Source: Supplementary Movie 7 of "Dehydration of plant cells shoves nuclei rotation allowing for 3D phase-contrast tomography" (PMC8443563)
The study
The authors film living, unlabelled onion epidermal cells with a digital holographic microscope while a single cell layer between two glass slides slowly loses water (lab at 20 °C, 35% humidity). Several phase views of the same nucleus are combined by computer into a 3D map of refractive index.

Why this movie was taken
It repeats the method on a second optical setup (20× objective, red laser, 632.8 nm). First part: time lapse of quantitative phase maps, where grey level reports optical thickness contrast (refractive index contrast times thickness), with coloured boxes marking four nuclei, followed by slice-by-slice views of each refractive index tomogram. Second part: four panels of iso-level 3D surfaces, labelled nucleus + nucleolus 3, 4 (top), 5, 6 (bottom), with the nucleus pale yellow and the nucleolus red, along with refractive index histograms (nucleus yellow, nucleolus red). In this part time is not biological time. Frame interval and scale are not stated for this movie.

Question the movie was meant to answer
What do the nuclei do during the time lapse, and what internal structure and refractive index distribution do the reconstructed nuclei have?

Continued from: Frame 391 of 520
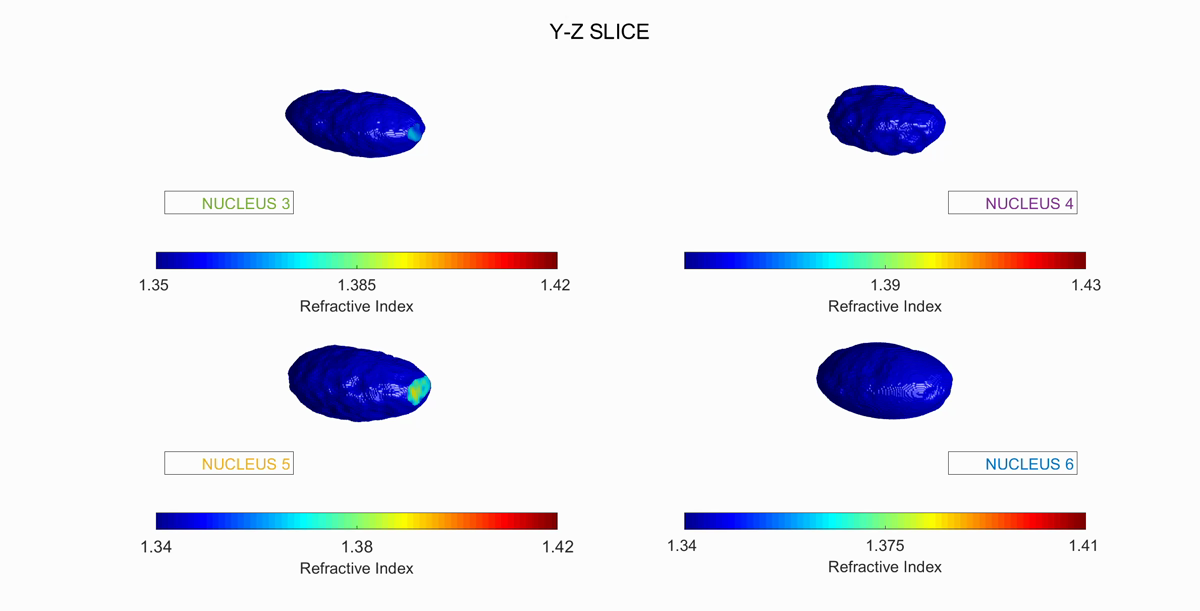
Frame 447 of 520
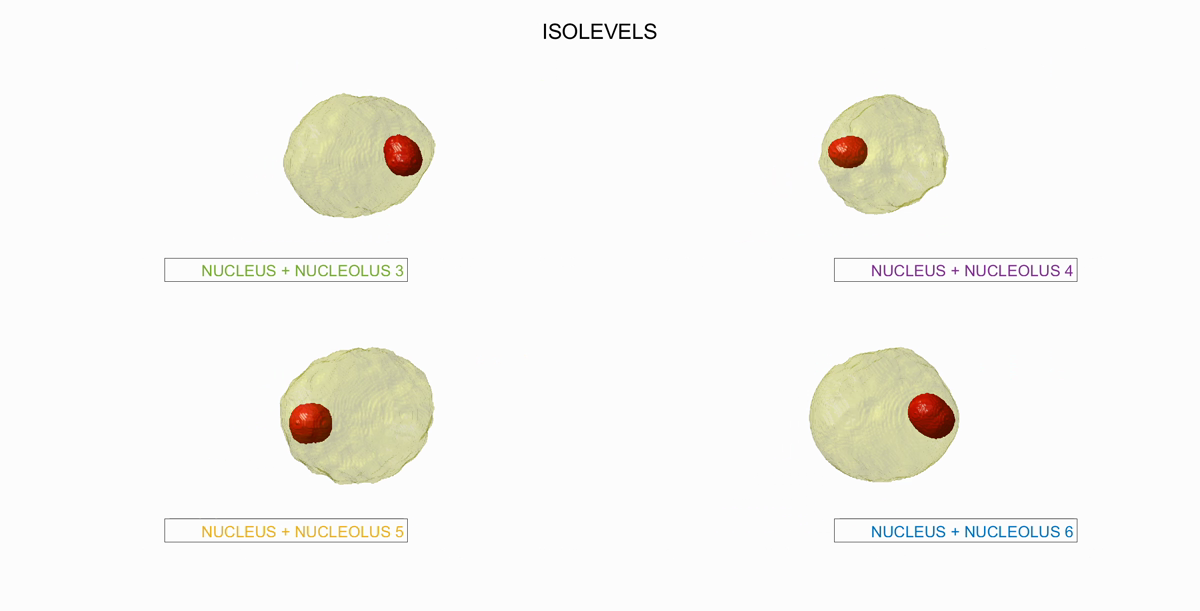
The authors now divide each nucleus into a larger body and one small, compact nucleolus set off-centre near the envelope. The refractive index distributions (frames 396–445) put nucleolus 3 at about 1.399 on average against 1.379 for its nucleus, and nucleolus 5 at about 1.396 against 1.378, fitting concentrated RNA and protein; in HeLa cells, too, tomography picks out the nucleolus by its refractive index (PMC6679011). Even so, nucleolus 3 supplies only about half of its nucleus's material above 1.40, and nucleolus 5 about a quarter. In nuclei 4 and 6 the excess is small, about 1.392 against 1.384 and 1.383 against 1.377, and roughly a fifth of the nucleus is denser than the nucleolar average, so the position and shape of the high must also have guided the boundary.

The nucleoli make up only one to two per cent of the measured material, so they barely shape the overall distributions. Their positions agree with the sections: nucleoli 3 and 6 sit towards one side of the display and 4 and 5 towards the other, just as their highs came at opposite ends of the sweep.

The nuclei look nearly round here although the completed section bodies were long ovals, so this is probably an oblique view that foreshortens the long axis.

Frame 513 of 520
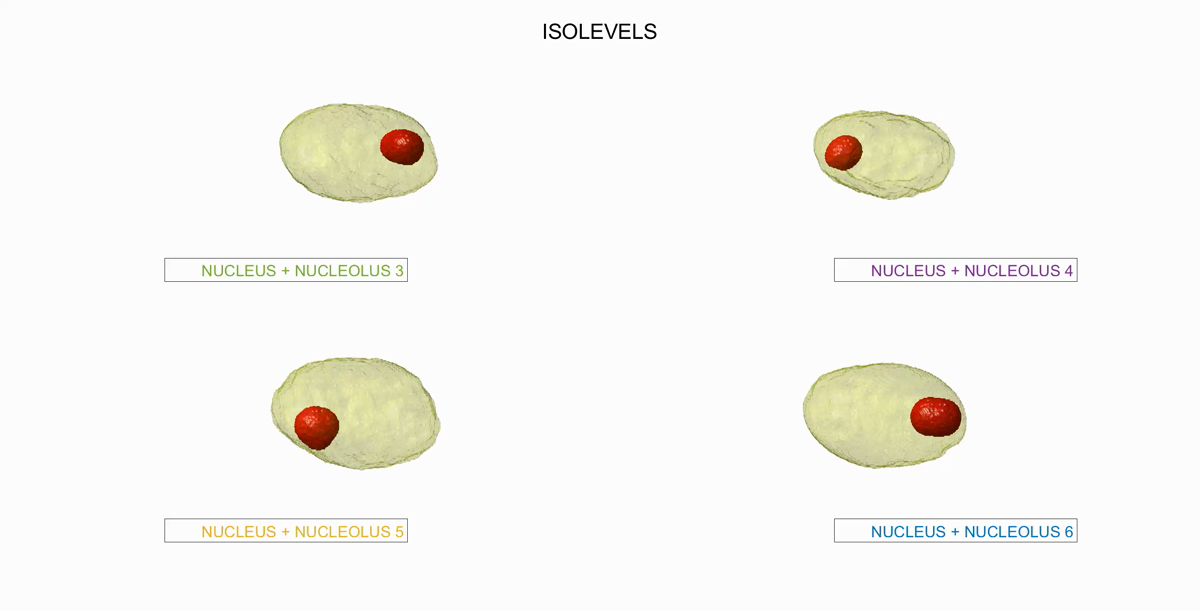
The nuclei undergo no biological change here; the reconstruction is simply turned, showing that all four are elongated, mildly flattened bodies. Nucleus 3 is a long oval from the side, a short upright oval end-on and a slimmer spindle from another side. In each nucleus the length is about twice the thinnest dimension and about one and a half times the middle one, so elongation matters more than flattening. Turning such a body could produce the disc, oval and rod outlines seen in the living cells.

Each nucleolus stays compact from every direction and sits towards one pole, more than half of the way from the centre to the tip. Nucleolus 6 reaches the rendered nuclear surface, fitting the dense material in the first cross-sections at that end, though the chosen index thresholds could exaggerate contact. Nucleoli assemble at ribosomal DNA, which in Allium species most often lies near chromosome ends (PMC6373409); tethering of those regions to the envelope could explain the off-centre position, but this movie shows no tether.

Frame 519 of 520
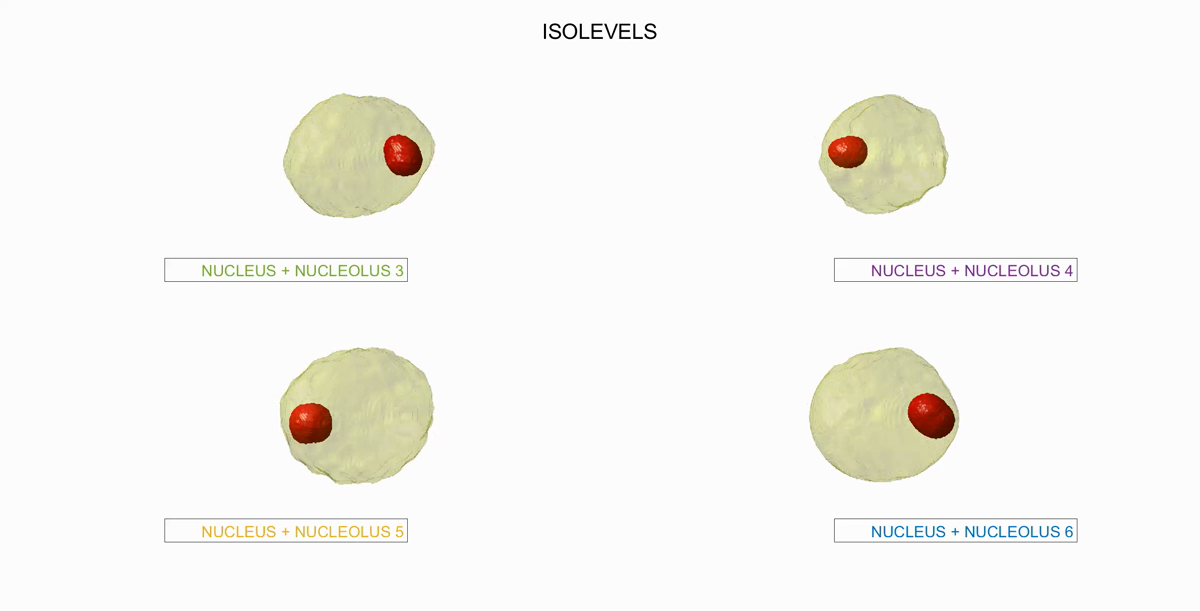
The reconstruction turns back to the oblique view it started from and then rests, and nothing biological has changed. The ovals open into near-discs because each body rolls about its long axis and brings its middle dimension into view, while the long axis stays tilted away from the viewer and so looks short. The near-round outlines are therefore foreshortened, not broad faces. Taken over the whole turn, each nucleus is roughly twice as long as it is thick, with a middle width about a third greater than the thickness. Pressure between vacuole and wall could produce the mild flattening, though the movie does not test that.

Rolling about the long axis would change a living nucleus from a narrow, bright outline to a wider, fainter one, and tilting of the long axis would turn a rod into a compact disc. Each nucleolus remains one compact body near the nuclear edge, slightly oval in nuclei 3 and 6.

Together, the movie supports nuclei that move and reorient as the tissue dries. What drives them, and whether they also lost some water, remains unresolved.

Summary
Onion epidermal cells hold each nucleus in a thin cytoplasmic layer around a large vacuole, from which it can be carried and turned. Across frames 1–233, as the tissue dried, individual nuclei travelled and changed outline independently while the walls largely held and no clear protoplast retraction appeared. Nucleus 6, boxed at frame 199, lay small and bright against a side wall, lengthened and dimmed, left the wall, then broadened. Such reversals fit an elongated, mildly flattened body turning better than steady shrinkage. Part of the change came in two single steps (frames 101–102 and 152–153) that look like gaps in the recording; travel had nearly stopped by frame 233. Actomyosin, streaming and falling turgor are plausible drivers, but none was visible.

From frame 234 there is no biological time. The sections (to about frame 391) show unevenly packed nuclei, and the surfaces (frames 447–519) show bodies about twice as long as they are thick, each with one compact nucleolus towards one end.

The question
Partly answered. Frames 1–233 show nuclei moving and changing outline, and the reconstructed shape (frames 447–519) supports rotation. They do not exclude some deformation or water loss, and without a time scale they give no rates. Internal structure is clear at the level of one assigned nucleolus per nucleus (frames 447–519). Nuclear refractive index peaks between about 1.378 and 1.388. Nucleoli 3 and 5 average about 1.40, some 0.02 above their nuclei, and their highs appear from both cutting directions (frames 301 and 381). Nucleoli 4 and 6 average only 0.006–0.008 above theirs, so their boundaries are less secure, although each has a local high in the cross-sections at the matching end (about frames 375–378 and 324–330). The reconstruction assumes rigid nuclei, and no independent nucleolar marker checks it. The boxed stretches, which probably supplied the views, avoid both steps.

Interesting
1. All four nucleoli lie towards one pole, near the nuclear edge (frames 447–519). Ribosomal DNA tethered to the envelope could hold them there. I am fairly sure of the position and unsure of the cause. Test: image fibrillarin and an envelope marker together, with FISH for ribosomal DNA, in undried and drying tissue.

2. Nucleoli 4 and 6 are barely denser than much of their nuclei, unlike 3 and 5 (frames 396–445). This could reflect lower ribosome production, denser chromatin or reconstruction error. My confidence is low. Test: label nascent RNA with EU and stain DNA in the same nuclei after repeated tomography.

3. Many nuclei change together in one step at frames 101–102 and again at 152–153, about four and six times the usual frame-to-frame change; the second also shifts the whole field and alters wall shading. Two companion time lapses show no step above about one and a half times their usual change. I am sure of the steps and fairly confident that they are recording gaps, though a sudden turgor or mechanical change is possible. Test: add timestamps and wall fiducials, compare hydrated controls, and block actin with latrunculin.

